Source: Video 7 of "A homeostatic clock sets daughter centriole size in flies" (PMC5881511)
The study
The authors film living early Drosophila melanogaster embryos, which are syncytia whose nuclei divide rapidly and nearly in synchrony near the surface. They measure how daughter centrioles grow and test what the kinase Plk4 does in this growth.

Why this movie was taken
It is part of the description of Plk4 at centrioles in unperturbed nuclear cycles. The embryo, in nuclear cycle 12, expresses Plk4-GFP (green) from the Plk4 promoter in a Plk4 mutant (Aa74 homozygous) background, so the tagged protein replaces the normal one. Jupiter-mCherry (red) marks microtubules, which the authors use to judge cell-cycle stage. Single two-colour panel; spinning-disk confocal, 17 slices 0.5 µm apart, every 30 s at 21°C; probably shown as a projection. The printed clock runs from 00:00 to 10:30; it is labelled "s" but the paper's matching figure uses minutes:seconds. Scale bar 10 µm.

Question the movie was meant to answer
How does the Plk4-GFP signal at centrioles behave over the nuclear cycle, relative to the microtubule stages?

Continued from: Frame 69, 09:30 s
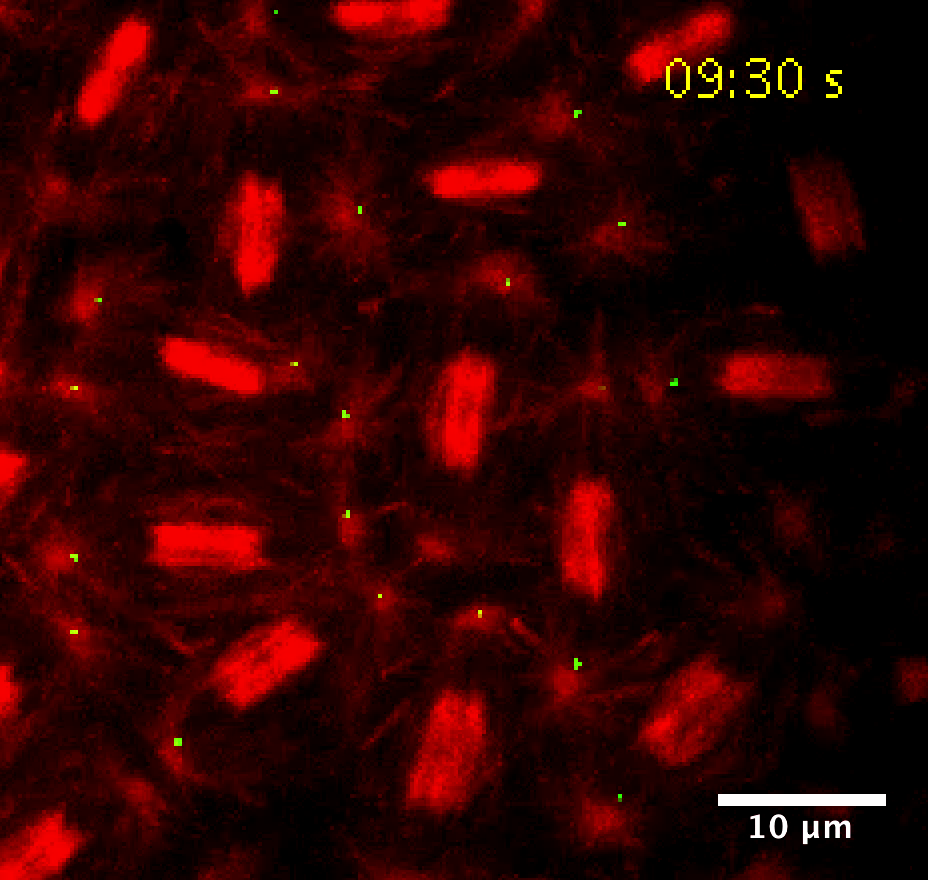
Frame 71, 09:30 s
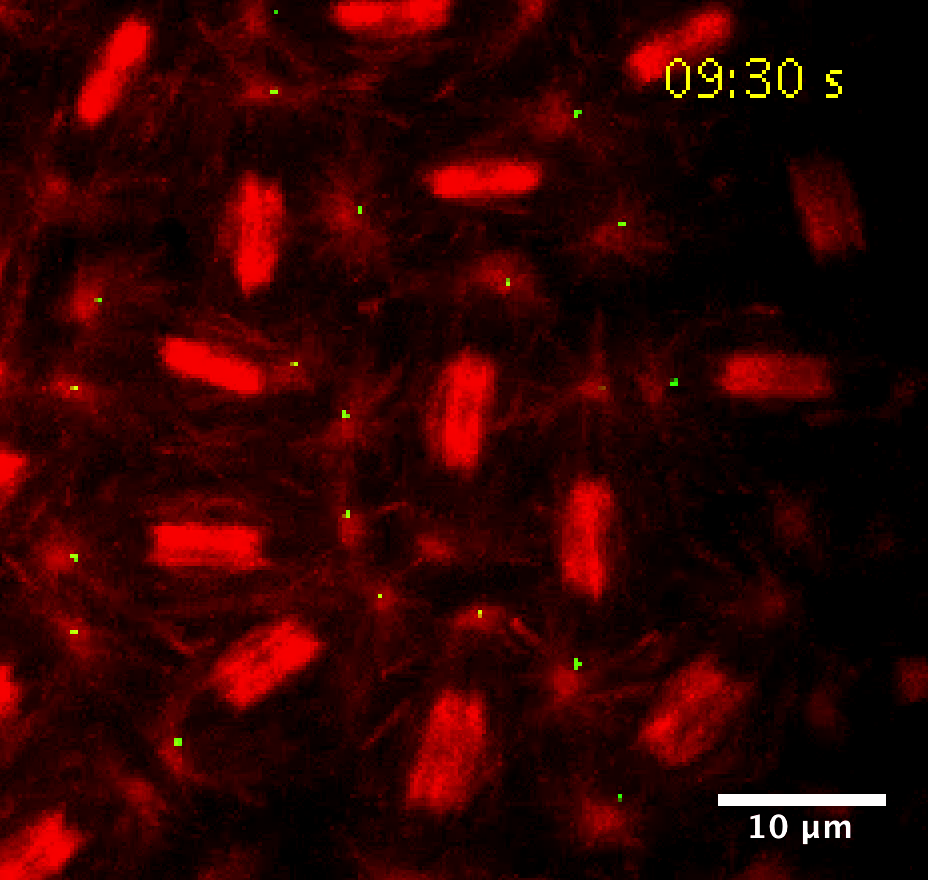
The embryo has not advanced: the clock still reads 09:30, and the midzone bundles, polar asters and nineteen or twenty Plk4-GFP foci are all unchanged, so this is the same time point shown again. The steady foci therefore do not show that Plk4 loading has paused or reached a plateau, and the steady bundles do not show that telophase has stalled.

The state remains telophase with Plk4 recovery under way but incomplete. One spindle near the middle of the field has a clear Jupiter-labelled aster at each pole, about 16 µm apart, yet a Plk4-GFP focus at only one. Both poles share the same cytoplasm, so this probably reflects a small difference in Plk4 around the display threshold, although its centrioles could genuinely reload at different rates. Whether the remaining poles fill in, and whether single foci split into pairs as at 00:00, is still open.

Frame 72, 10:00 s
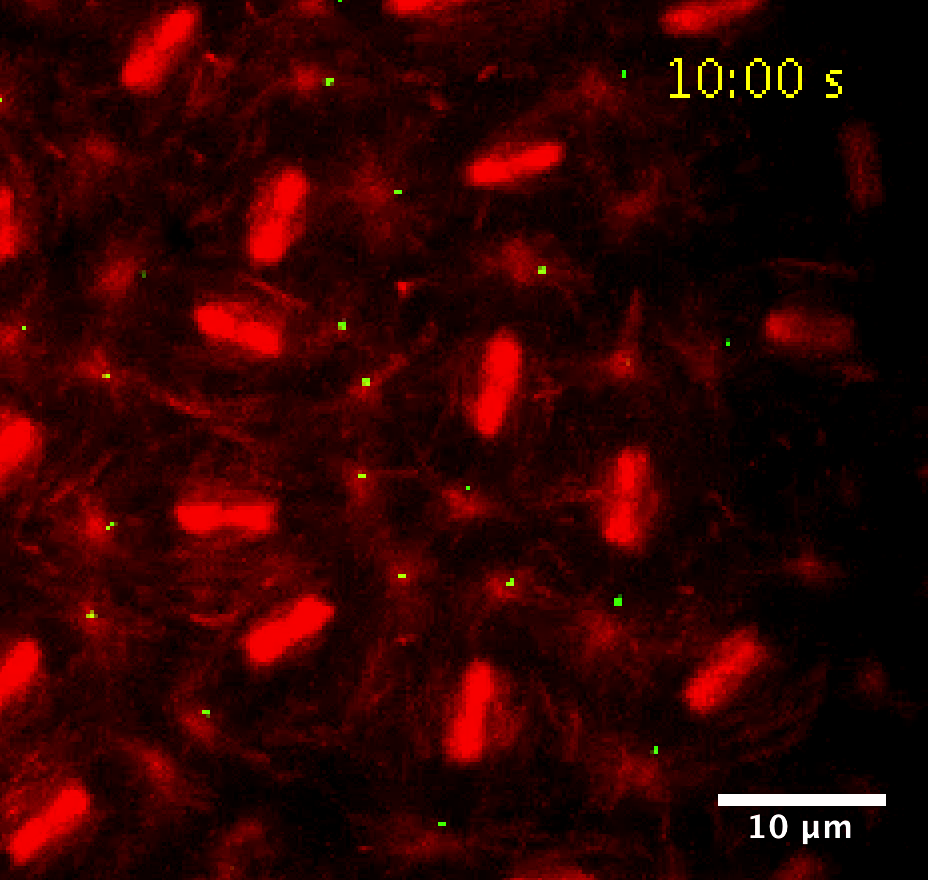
The embryo is finishing telophase of cycle 12, and its centrioles keep their regained Plk4. The Jupiter-labelled central spindles all shorten slightly, to a little under 6 µm, and a few become clearly narrower. Several now show a dim cleft across the middle, probably the dense antiparallel overlap where crosslinkers such as Feo and kinesin-6 collect and Jupiter binds less.

The polar centrosomes also move about 1–2 µm back towards each other. Elongation has therefore reversed slightly, perhaps because midzone pushing has ended and the stretched cytoplasm recoils as nuclei reform; tilt in depth could contribute.

The Plk4-GFP foci number about 22, versus 19 or 20, but two are at an edge where drift brought in new centrosomes, so the net gain is small. The mid-field spindle that lacked a focus at one pole now has one at both, while another pole has lost its focus. This supports threshold differences rather than centrioles unable to reload. Clear pairs like those at 00:00 are still absent.

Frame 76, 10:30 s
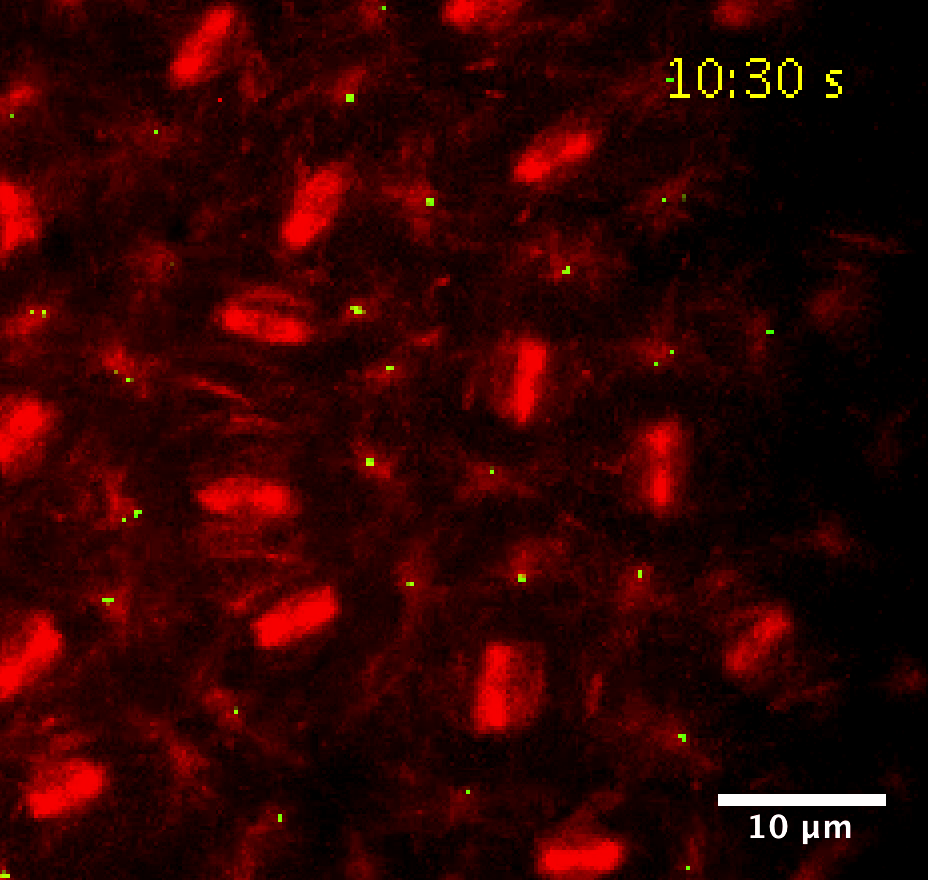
The embryo's centrioles are probably separating as it passes from telophase towards S phase of cycle 13, with Plk4 still loading. At about five polar centrosomes the Plk4-GFP signal is now a pair of foci roughly 0.7–1.3 µm apart, as expected once separase and Polo activity have disengaged mother and daughter. Two of these centrosomes had almost no detectable focus 30 s ago, so recruitment and separation become visible together. Foci rise from about 22 to just over 30, slightly helped by drift.

The Jupiter-labelled central spindles dim and shorten to about 5 µm, and two or three splay into parallel strands, so the midzone is probably disassembling. Poles draw about 1 µm closer, continuing the earlier retraction.

The embryo is thus returning to its 00:00 state: paired Plk4 foci beside midzone remnants. Plk4 is high around mitotic exit, falls through S phase and is lowest in mid-mitosis. This recovery shows bleaching alone cannot explain the loss, and fits a fresh Plk4 pulse loading each cycle before new daughters grow. The same order, with a rise in M phase and a peak in early to mid S phase, has been measured in fly embryos (PMC7327525).

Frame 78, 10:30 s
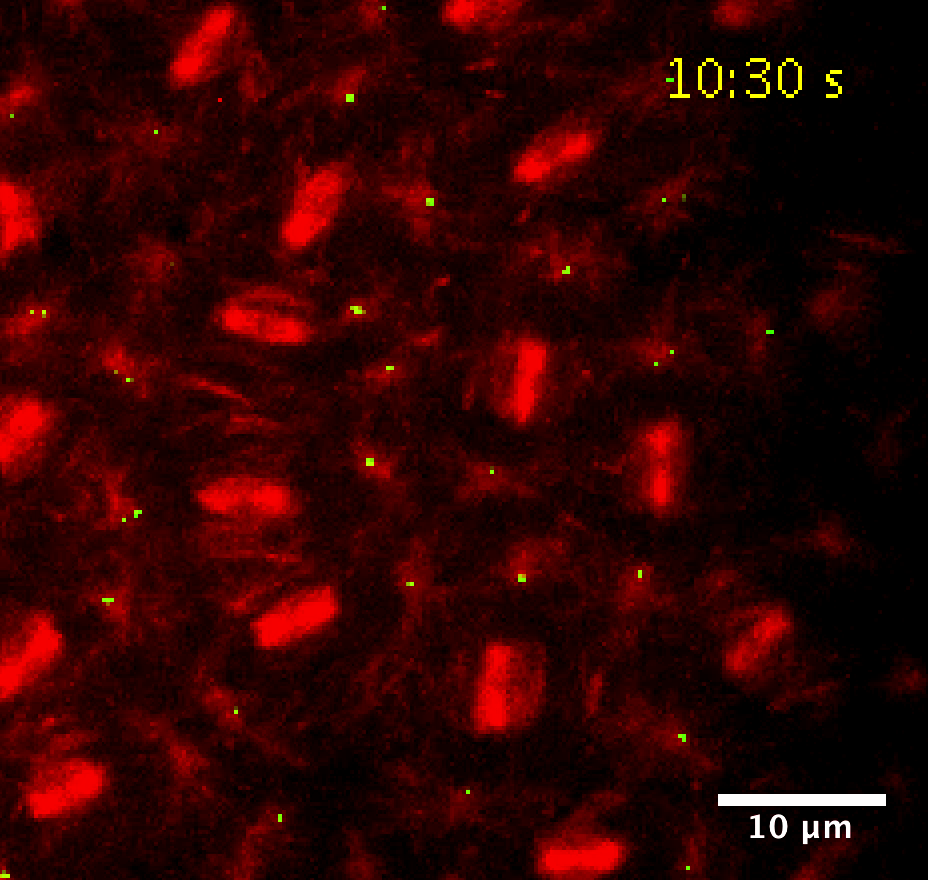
The embryo has not advanced: the clock still reads 10:30, and the midzones, polar asters and just over 30 Plk4-GFP foci are unchanged, so this is the same time point shown again. It therefore does not show that Plk4 loading has levelled off or that centriole separation has paused.

The cycle is nearly closed but not complete. About five centrosomes show paired Plk4 foci, roughly 0.7–1.3 µm apart, whereas most still show one, or none above the display threshold. At 00:00 most were already paired and 1–2 µm apart. Most mother and daughter centrioles are therefore probably still too close to resolve, or one of each pair holds too little Plk4 to see. Because Plk4 is still rising here, its peak level and timing in cycle 13 remain unknown. The movie shows Plk4 leaving and returning with the nuclear cycle, but not whether this oscillation sets daughter centriole growth.

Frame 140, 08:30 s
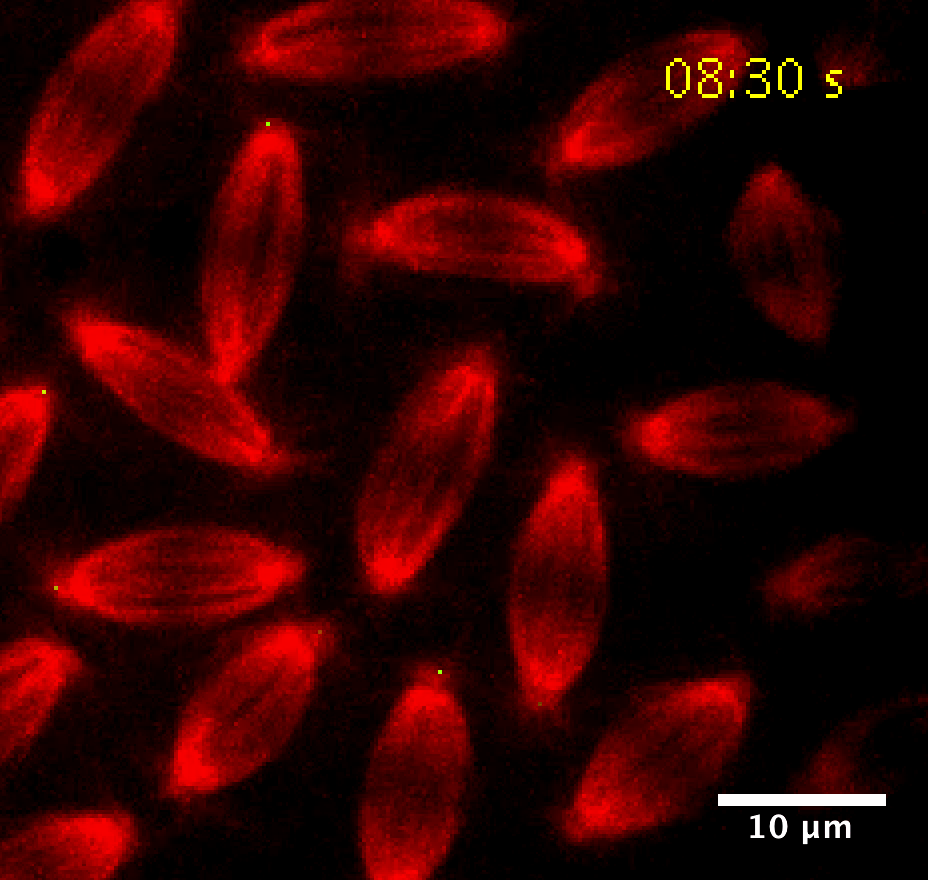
The embryo has not reversed its cycle: after 10:30 the recording restarts at 00:00 and replays the same embryo, now at 08:30. The falling Plk4, low mid-mitotic Plk4 and spindle assembly seen again on the way are therefore the same events, not cycle 13 and not independent evidence.

Comparing 08:30 with 10:30 shows how quickly mitotic exit resets the centrosomes. At 08:30 Plk4-GFP marks only four poles clearly and two faintly, each on a different spindle. Two minutes later just over 30 foci are visible, many larger and some paired. Most of this loading therefore follows anaphase onset, fitting release from Cdk1 inhibition, although Cdk1 activity is not measured here.

Microtubules change over the same interval. Jupiter signal is confined mainly to spindles about 15 µm long at 08:30, with little between them, whereas by 10:30 short midzones sit among fine microtubules spread through the shared cytoplasm. Falling Cdk1 activity probably stabilises these as well, so the two resets may share a cause without one driving the other.

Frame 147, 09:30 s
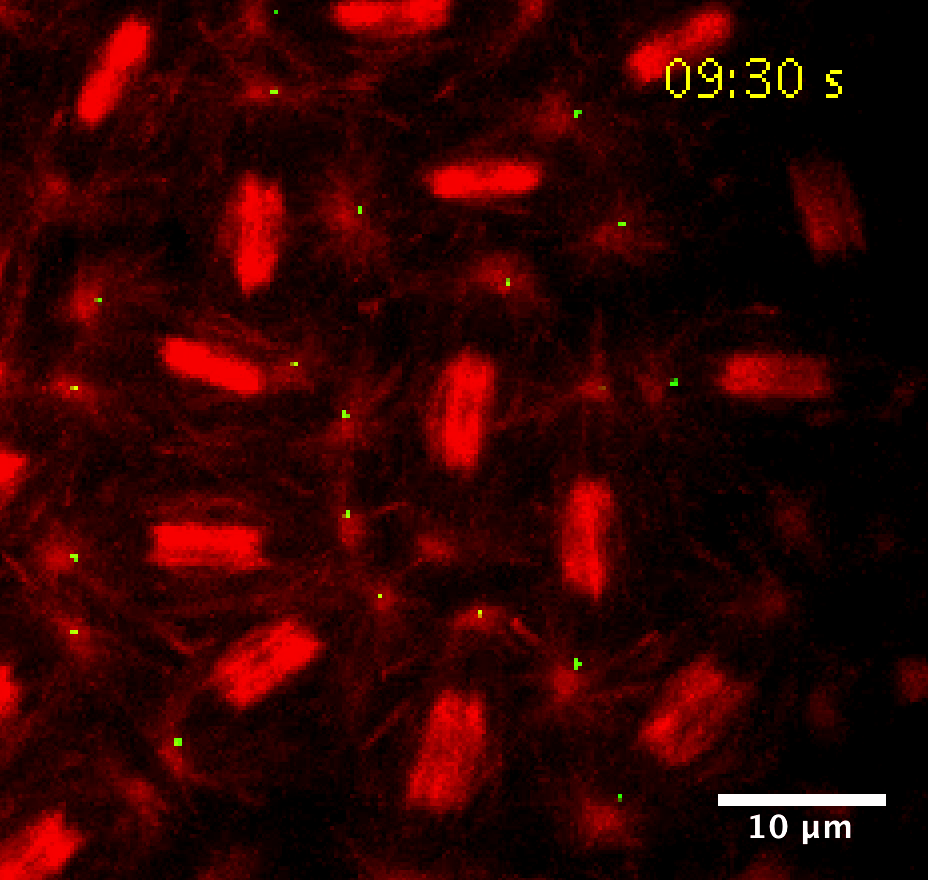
The embryo replays early anaphase to telophase of cycle 12: the clock runs again from 08:30 to 09:30, so this is no second mitosis and no independent evidence of Plk4 recovery.

It does show the order of mitotic exit. Spindles elongate first, reaching 15–18 µm by 09:00 as Jupiter signal thins near the poles and polar asters stand out. The half-spindles then empty within the next 30 s, leaving compact midzones 6–7 µm long. Plk4-GFP foci rise through both steps, from about six to eleven, then nearly twenty. Reloading therefore starts before the midzone compacts and cannot depend on it. Counts near the display threshold do not give a loading rate.

Jupiter signal in the shared cytoplasm rises over the same minute, most of it already by 09:00, before the half-spindles empty. Fine microtubules therefore begin to spread as Plk4 starts returning. Falling Cdk1 activity could release both these microtubules and Plk4 recruitment, but the movie shows only that they coincide.

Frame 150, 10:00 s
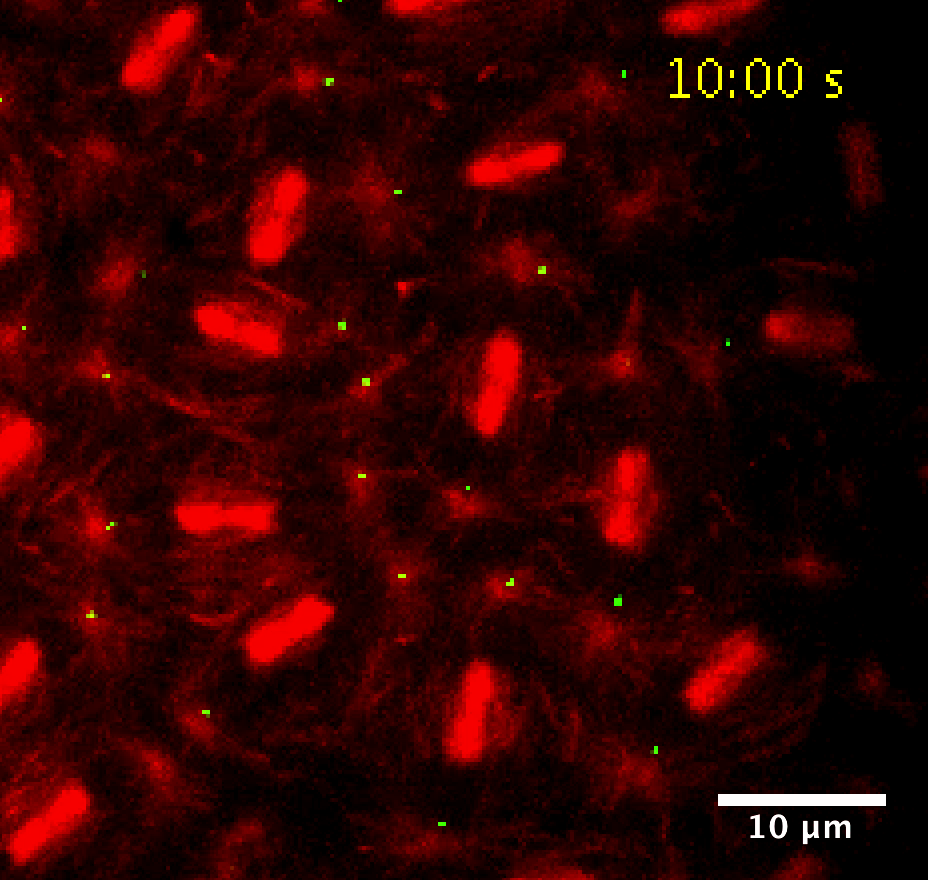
The embryo repeats the same half minute of telophase, from 09:30 to 10:00, so this is no new evidence of Plk4 loading. What it clarifies is the mechanics of mitotic exit.

The poles retract by about 0.6–2.3 µm, measured between Plk4-GFP foci in five spindles that lie in quite different orientations. That makes tilt in depth a less likely explanation. All the Jupiter-labelled midzones measured shorten, by roughly 0.3–0.9 µm, so loss of midzone length could account for part of the retraction, with cytoplasmic recoil a possible contributor.

Narrowing is less uniform. A few of the widest midzones tighten to about 2 µm across, while others keep their width. A syncytial embryo has no cytokinetic ring between sister nuclei here, so crosslinkers drawing bundles together, or loss of outer microtubules, probably cause this where it occurs.

Several Plk4-GFP foci sit up to about 1.6 µm off their asters in the direction of embryo drift. In S phase they were offset the other way, when the embryo drifted the other way, so a delay between channels is the likely cause, not Plk4 leaving centrioles.

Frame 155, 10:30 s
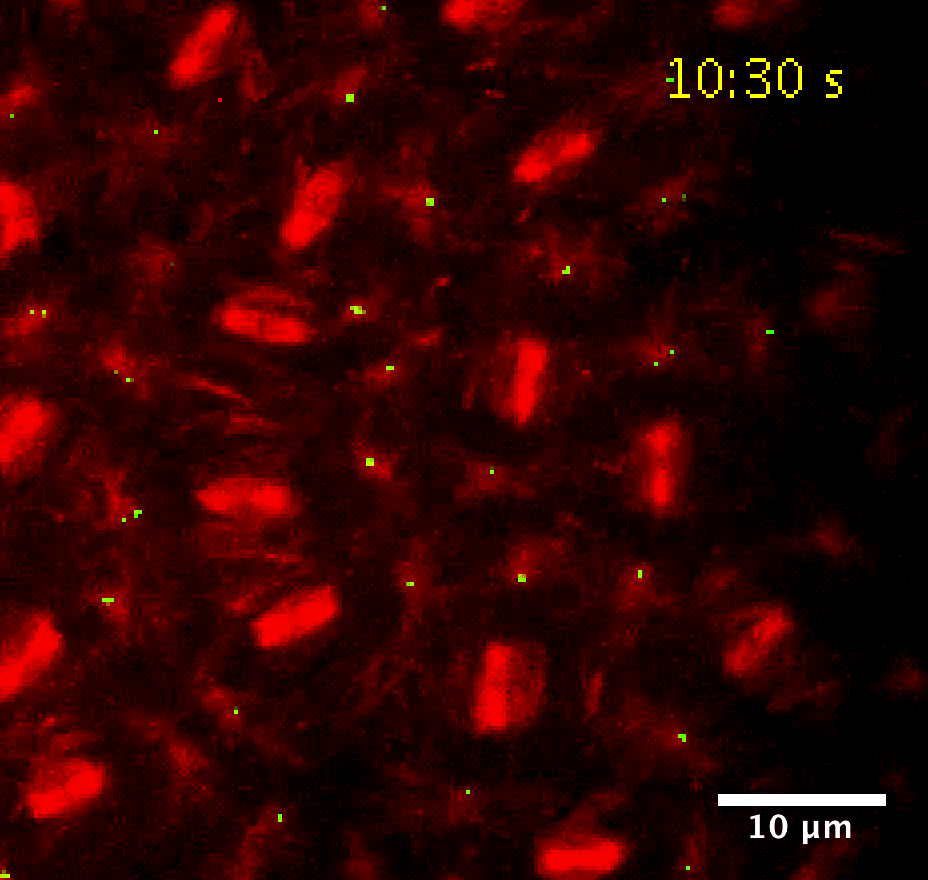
The embryo repeats its step from telophase toward S phase of cycle 13, from 10:00 to 10:30, so this adds no independent evidence of Plk4 loading. Followed individually, the centrosomes acquire paired Plk4-GFP foci in two ways. Roughly three go from one focus, or two touching ones, to a resolved pair, as expected if disengaged centrioles move apart. The other two had little or no focus, so there Plk4 loading also brought the centrioles into view. A sibling crossing the display threshold could mimic the first route.

The midzones keep shortening and dimming, mostly without widening. Two or three splay, one into parallel strands spanning almost 4 µm and another with a dim gap between strands. Crosslinking may therefore be loosening locally, so some bundles separate before they vanish. Most measurable spindles shorten by about 1–2 µm between poles.

Several Plk4 foci also lie closer to their asters again as the drift slows, which supports the channel-delay explanation for their earlier offset.

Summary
Centrioles in this syncytium share one cytoplasm and load and lose Plk4 nearly together. At 00:00, in early S phase of cycle 12, most centrosomes carry two Plk4-GFP foci 1–2 µm apart, consistent with disengaged centrioles. Visible Plk4 stays nearly level for about a minute, then falls as sibling centrosomes separate and their Jupiter-labelled asters strengthen; about seven foci remain at 05:30. Mitosis begins at about 05:30–06:00, slightly earlier on one side of the field, as microtubules fill the gap between asters. Plk4 stays low and reaches one to three foci at 07:00–08:00.

Spindles elongate faster from about 08:30, probably after APC/C activation. Foci then rise from about six to eleven at 09:00, nearly twenty at 09:30 in telophase, and just over 30 at 10:30, when about five centrosomes show pairs. The midzones are still strong at 10:30 and only faint at 00:00, so the cycle has not quite closed. Everything after that is a replay of the same cycle. Falling Cdk1 activity may permit reloading, but an Asterless-resetting phosphatase is another proposal (PMC7327525). Elsewhere, Plk4 is known to start daughter assembly through Ana2 and Sas-6.

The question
Centriolar Plk4 oscillates with the nuclear cycle: high at early S phase (00:00–01:00), declining through S phase (about 60% of the starting visible total at 03:00, under 10% at 05:30), lowest in mid-mitosis (07:00–08:00), and returning from anaphase through telophase (08:30–10:30, again about 60%). It falls while asters grow and returns as polar asters weaken and half-spindles empty. The recovery shows that bleaching alone cannot explain the loss. The order matches quantified Plk4 oscillations in fly embryos, which rise in M phase and peak in early to mid S phase (PMC7327525).

The movie answers the question clearly for direction and order, but only partly for size and timing. It shows one embryo and one cycle, with a harsh display threshold, saturated foci and no separate centriole marker. The recording starts with Plk4 already high and ends while it is still rising, so neither the full peak nor a second decline is shown. Visible signal is not a measure of Plk4 amount. Whether the oscillation controls daughter growth is not tested.

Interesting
1. Several sibling foci at 00:00 are unequal. The older centriole might hold more Asterless and therefore more Plk4. Confidence is low, because the threshold exaggerates differences. Quantifying Plk4 and Asterless on raw data, with centriole age marked by photoconversion, would test this.

2. Early reloading often shows at only one pole of a spindle: at 08:30 every focus is on a different spindle, but by 09:30 at least five have both poles marked. Centrioles might reload at different rates, although threshold fluctuation is as likely. Tracking each pole with a constant centriole marker would separate these, and a Cdk1 sensor would test the proposed trigger.

3. Poles retract by about 0.6–2.3 µm from 09:30 to 10:00 while midzones shorten, and two or three midzones splay by 10:30. Midzone force may end before crosslinking loosens. Confidence is moderate for the retraction, low for its cause. Laser-cutting midzones and imaging Feo would test whether midzone shortening or cytoplasmic recoil pulls poles back.

